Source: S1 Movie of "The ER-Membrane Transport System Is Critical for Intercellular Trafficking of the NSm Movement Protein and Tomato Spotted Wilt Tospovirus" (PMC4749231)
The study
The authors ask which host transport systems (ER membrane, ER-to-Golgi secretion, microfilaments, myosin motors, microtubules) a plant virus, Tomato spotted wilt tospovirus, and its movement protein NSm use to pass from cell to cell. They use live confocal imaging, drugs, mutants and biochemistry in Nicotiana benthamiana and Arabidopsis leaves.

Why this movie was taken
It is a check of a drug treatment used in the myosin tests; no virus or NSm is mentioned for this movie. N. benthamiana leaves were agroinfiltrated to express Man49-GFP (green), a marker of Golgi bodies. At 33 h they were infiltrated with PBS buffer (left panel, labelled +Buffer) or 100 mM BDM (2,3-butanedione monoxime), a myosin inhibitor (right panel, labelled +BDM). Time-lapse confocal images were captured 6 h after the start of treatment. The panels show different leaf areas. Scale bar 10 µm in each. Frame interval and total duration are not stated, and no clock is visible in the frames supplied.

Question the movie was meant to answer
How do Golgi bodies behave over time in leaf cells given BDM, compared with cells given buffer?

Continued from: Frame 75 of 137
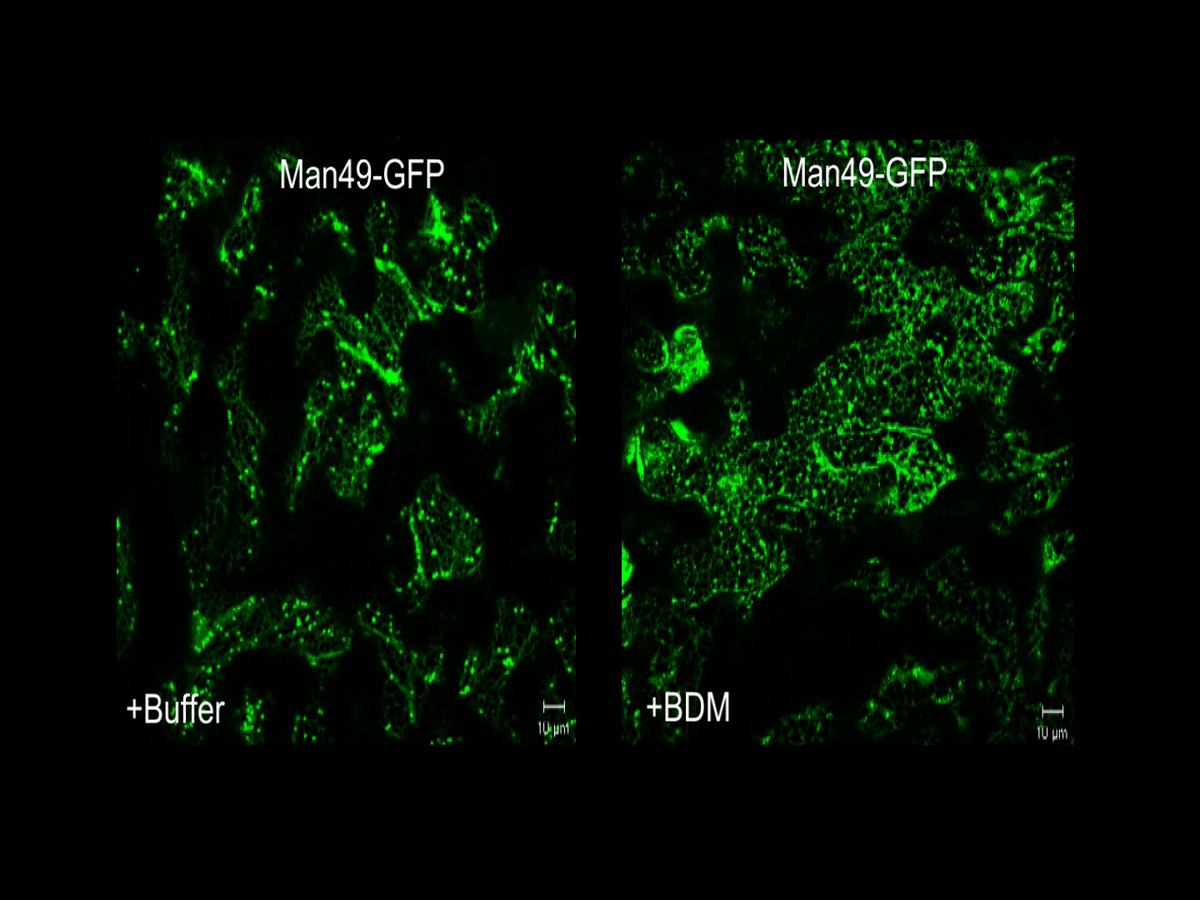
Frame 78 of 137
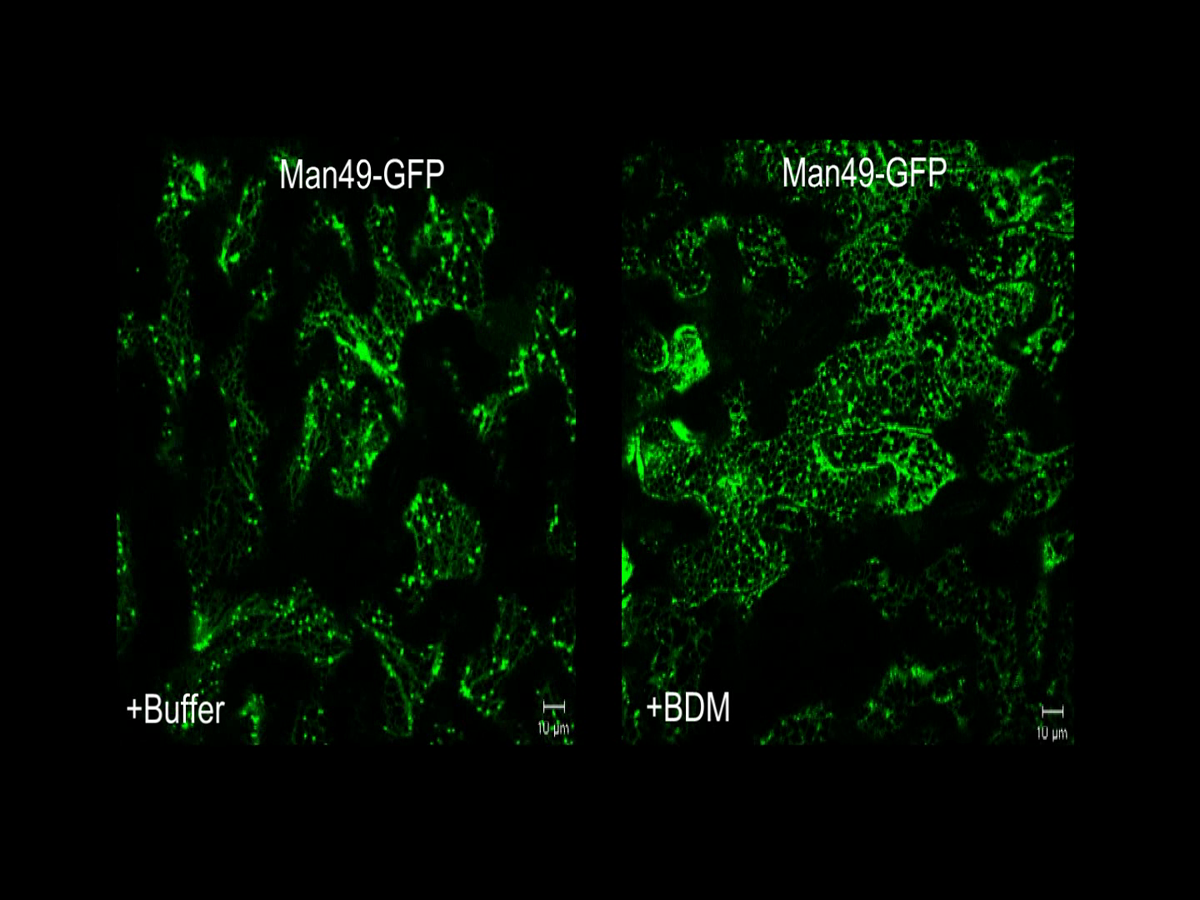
In the buffer cells, actomyosin flow keeps the ER load away from the cell margin and loosens membrane elsewhere. Frame 78 is a new image that follows on from frames 72 to 74, once the repeated image at 75 to 77 is set aside. On the central strand the load draws into a spindle around mid-strand, where most of it already lay. The edge strand of the adjoining cell loses its bright patch to thin threads, and the branched mass opens into a ring-like mesh with separate puncta. In the rounded cell region, the Golgi bodies gathered at one margin begin to spread. Membrane is probably being redistributed along bundled actin, although some could have moved out of focus.

The change from frame 74 is about what two captured images bring, so one image may be missing and the abruptness says nothing about speed.

The BDM panel also advances to a new image, and its cells keep their polygons and nearly nine in ten puncta from frame 74, so Golgi and ER remain stalled.

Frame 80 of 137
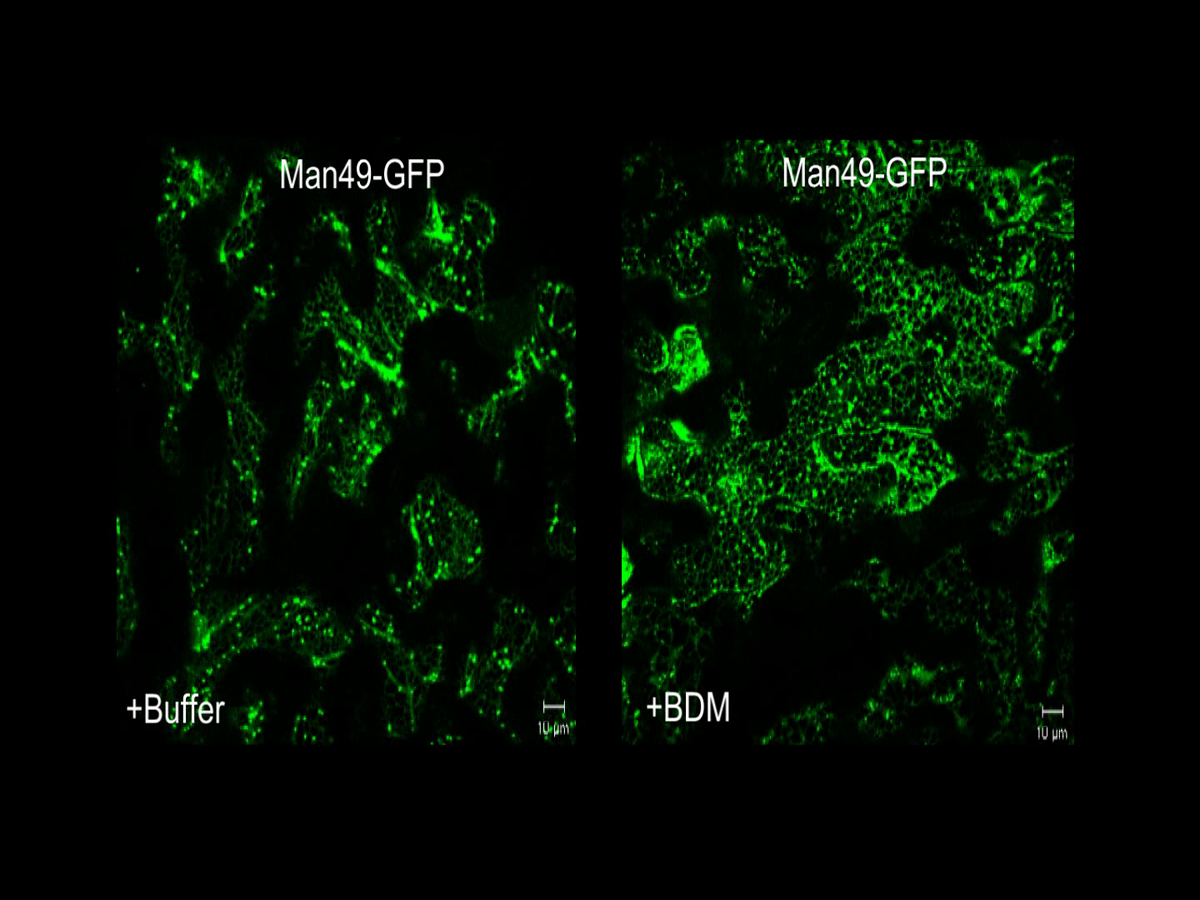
The buffer cells show an earlier moment of the same endomembrane flow, not a new round of transport. The ER load on the central strand lies heavy at the marginal end, the adjoining cell's edge strand is filled, the branched mass is compact, and a thin strand lines one margin of the rounded cell region. This image has not appeared before, yet Golgi bodies and ER in every cell lie midway between their layouts at frames 50 to 52 and 55 to 57, so it most likely belongs there and is shown out of order.

Put back in place, it shows the central load growing heavier toward the margin in a smooth series, so the load was held there first and drawn back later, by frames 72 to 78. The membrane is not returning to the margin now.

The BDM panel moves on to a new image at this step, and its cells keep their polygons and puncta. That is real evidence of continued arrest, though over only one more captured image.

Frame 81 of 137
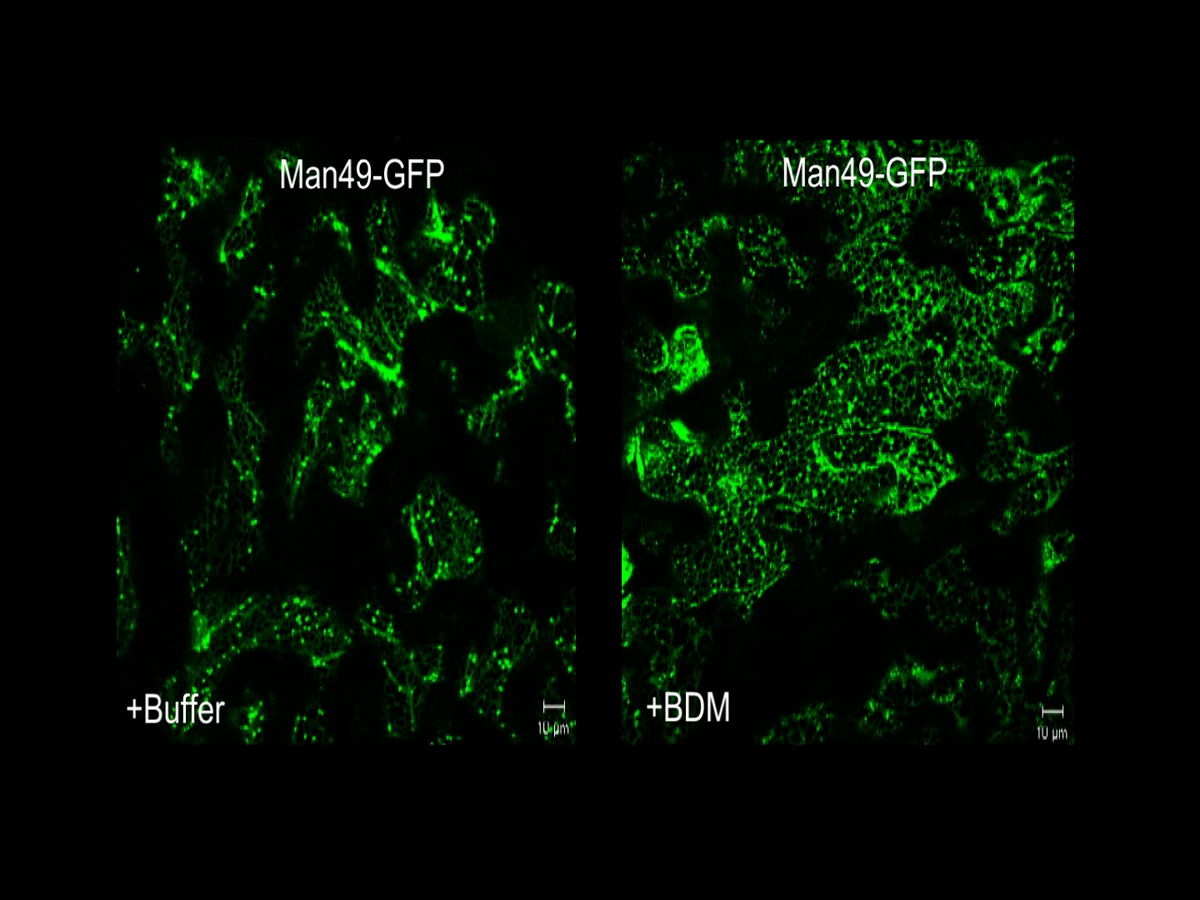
Neither the buffer nor the BDM cells visibly rearranged their Golgi bodies or ER over this single step. In the buffer cells, the ER load stays at the marginal end of the central strand, the neighbouring edge strand remains filled, and the Golgi bodies keep their frame 80 positions. Cells whose Golgi bodies and ER differ so much between other frames are unlikely to have all paused together, so the same captured image is probably being held.

In the BDM cells, the small ER polygons, the puncta at or near their junctions and the paired strands beside the membrane-rich region also keep their places, with only faint differences in sharpness. Because the buffer cells are just as still, this step cannot test whether BDM blocks myosin-driven movement. The case for arrest still rests on the steps where buffer Golgi bodies and ER changed layout and those in BDM did not.

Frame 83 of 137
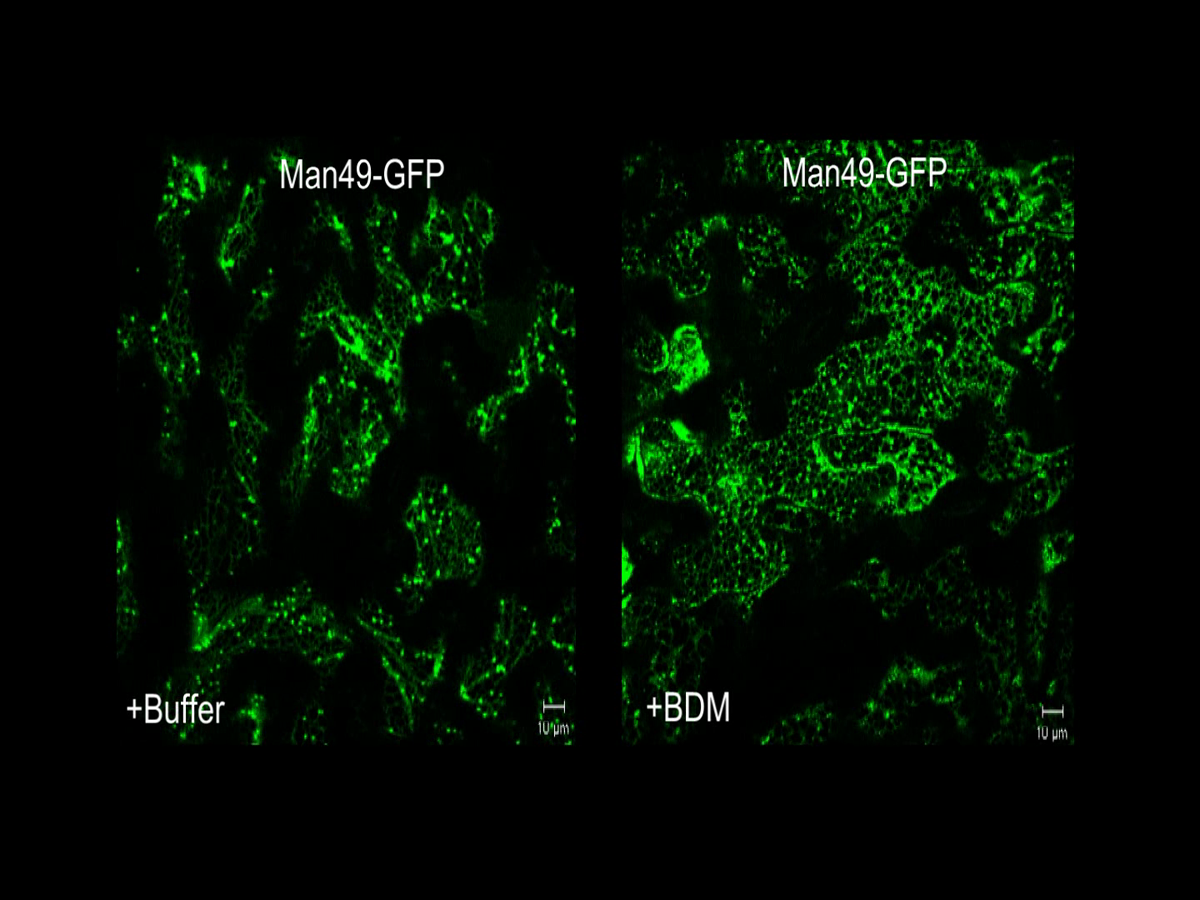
In the buffer cells, actomyosin flow begins to split a single ER load into parts. Frame 83 is a new image that follows frame 78, about two captured images on. The spindle on the central strand has frayed into a loop of threads, its densest part now lies slightly farther from the cell margin, and a second, smaller accumulation has appeared near the marginal end. In the cell just below, membrane collects along one side, and in the long lower cell parallel ER threads fan out from one end. About half of the Golgi bodies have left their frame 78 positions.

The apparent jump from frame 82 is only the return from an out-of-order image. The two accumulations suggest that one stretch of track, probably bundled actin, can carry membrane in separate lots, although material shifting through the focal plane could contribute.

The BDM panel also shows a new image, and its cells keep their polygons and nearly nine in ten puncta, consistent with continued arrest.

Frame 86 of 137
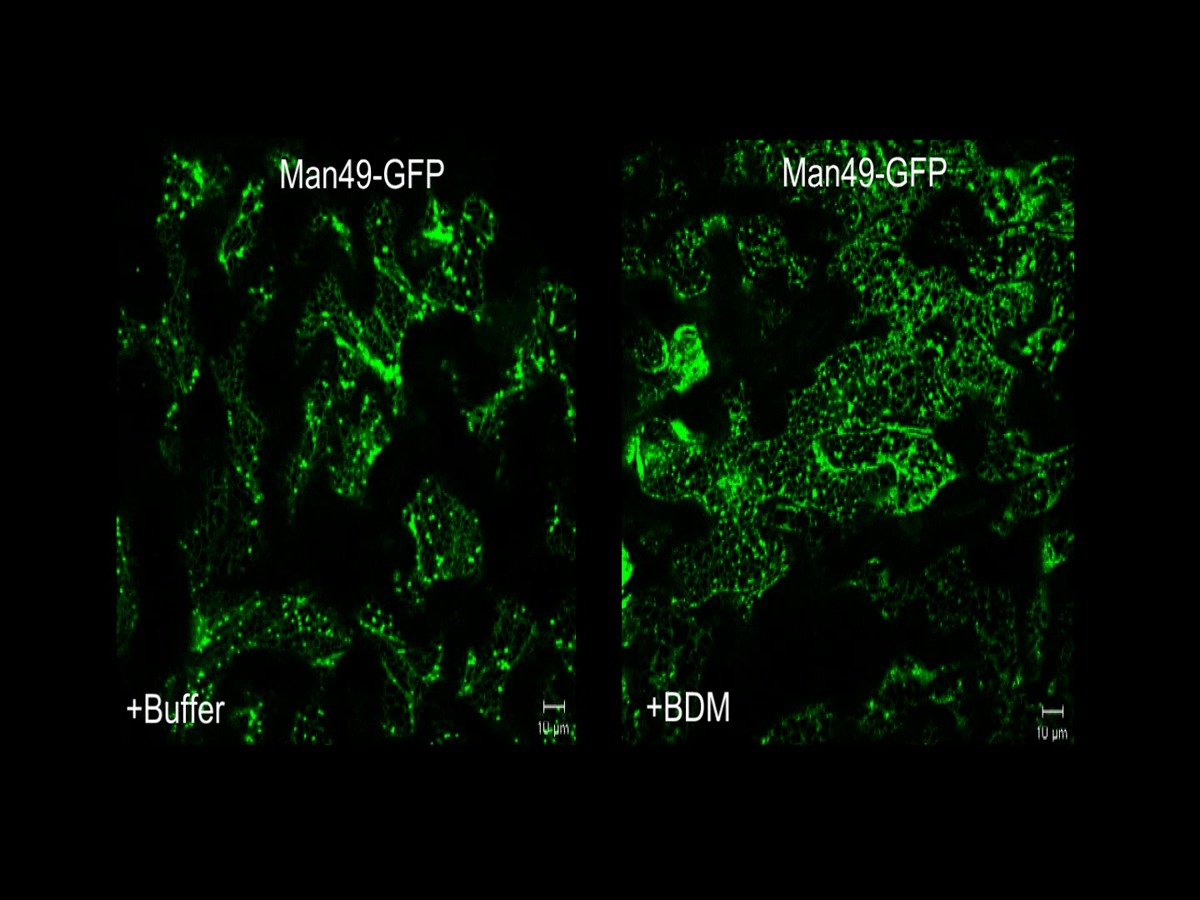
The buffer cells have not moved their membrane back: the image at frame 86 is the one already shown at frames 58 to 60. The single dense band on the central strand, heaviest at the marginal end, the filled edge strand and the compact branched mass all belong to that earlier moment, before the load was drawn back and began to split. No ER has been delivered toward the margin, and the change from loop to band cannot be read as bundling.

The BDM panel does advance here. Its cells show a new image in which the small ER polygons, the puncta at or near their junctions and the paired strands keep their places. Golgi and ER therefore remain stalled for a further captured image, although there is no fresh buffer image to compare with it, and the arrest still does not show that myosin is the target.

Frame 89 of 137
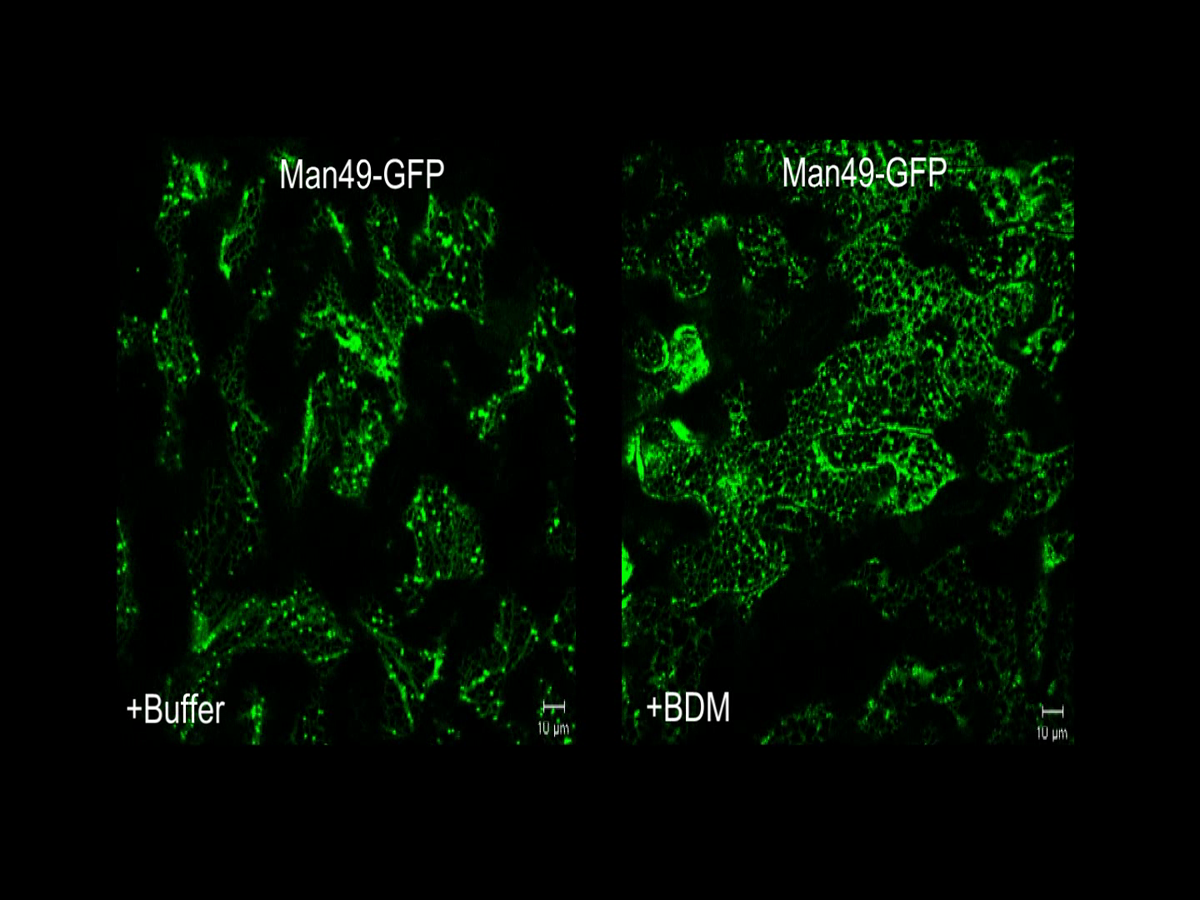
In the buffer cells, actomyosin flow completes the split of the central ER load and draws membrane into a new bundle next door. Compared with frame 83, the loop on the central strand has condensed into a mid-strand clump and a separate, punctate patch near the marginal end. In the cell just below, the membrane that had collected along one side is drawn into a straight strand about 30 µm long, probably bundled along actin. Cells therefore differ in where they hold dense strands or open mesh, as expected if each streams independently.

Frame 89 is a new image, about two captured images after frame 83, and the large jump from frame 88 is only the return from a repeated one. The direction of change from frame 83 can be read, but its speed cannot.

The BDM cells, also in a new image, keep their polygons and nearly nine in ten puncta from frame 85, still consistent with stalled Golgi and ER.

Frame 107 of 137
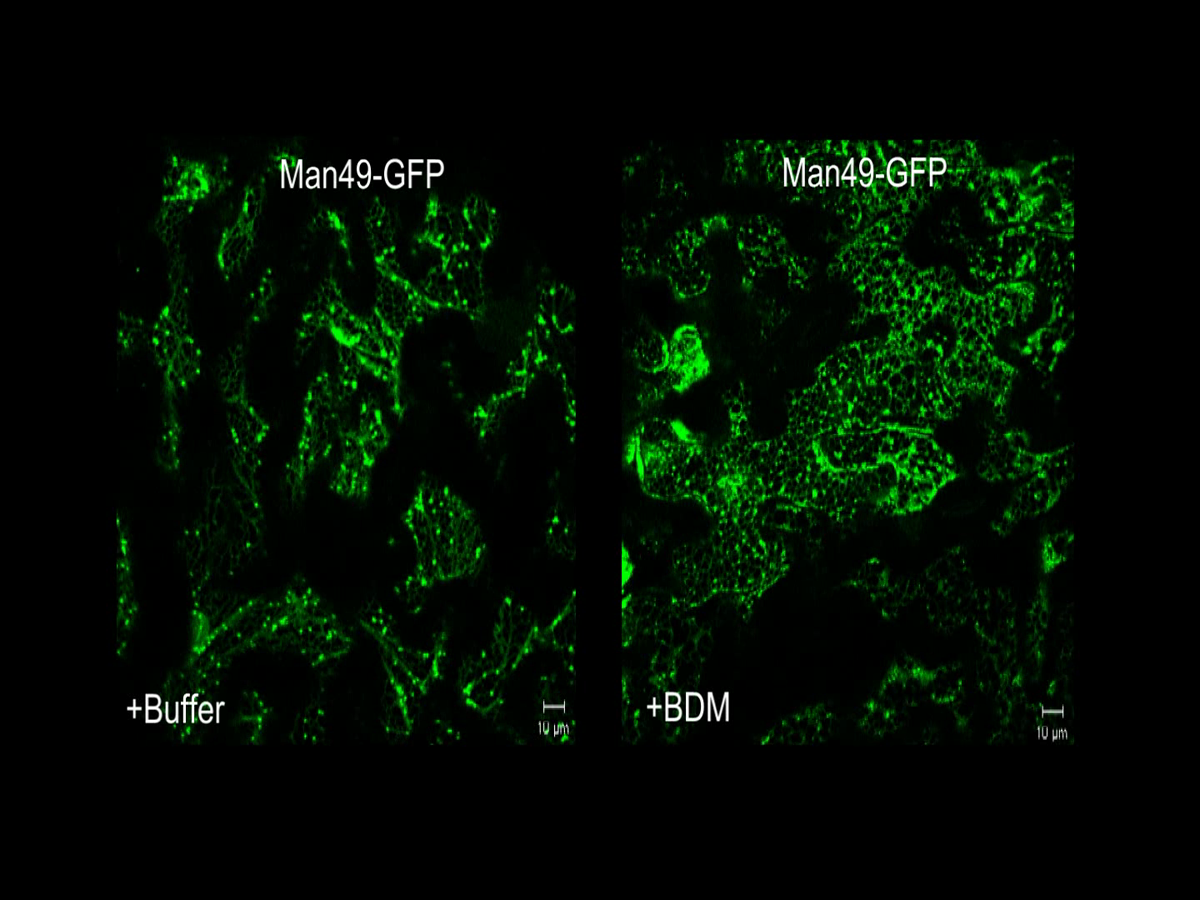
In the buffer cells, actomyosin-dependent flow is probably unloading ER membrane from some tracks and spreading it back into mesh while other tracks fill. In the cell below the central strand, the long straight strand shortens and breaks up from about frame 92, and by frame 107 separate Golgi bodies lie over open mesh along that side. On the central strand, the patch at the marginal end thins to fine threads, while the clump becomes more compact and settles toward the opposite end. The edge strand of the adjoining cell meanwhile refills with membrane and Golgi bodies. One load disperses while another holds, so each stretch of track seems to carry membrane independently.

Every buffer image in this run is new and follows smoothly from the last, so unloading and refilling are read in their true order. Only about a third of the puncta are still within 1 µm of their frame 89 places.

The BDM cells keep their ER polygons and about 85% of their puncta through frame 104. Their image at 105 to 107 repeats that of 83 to 85, so the last step is not a test.

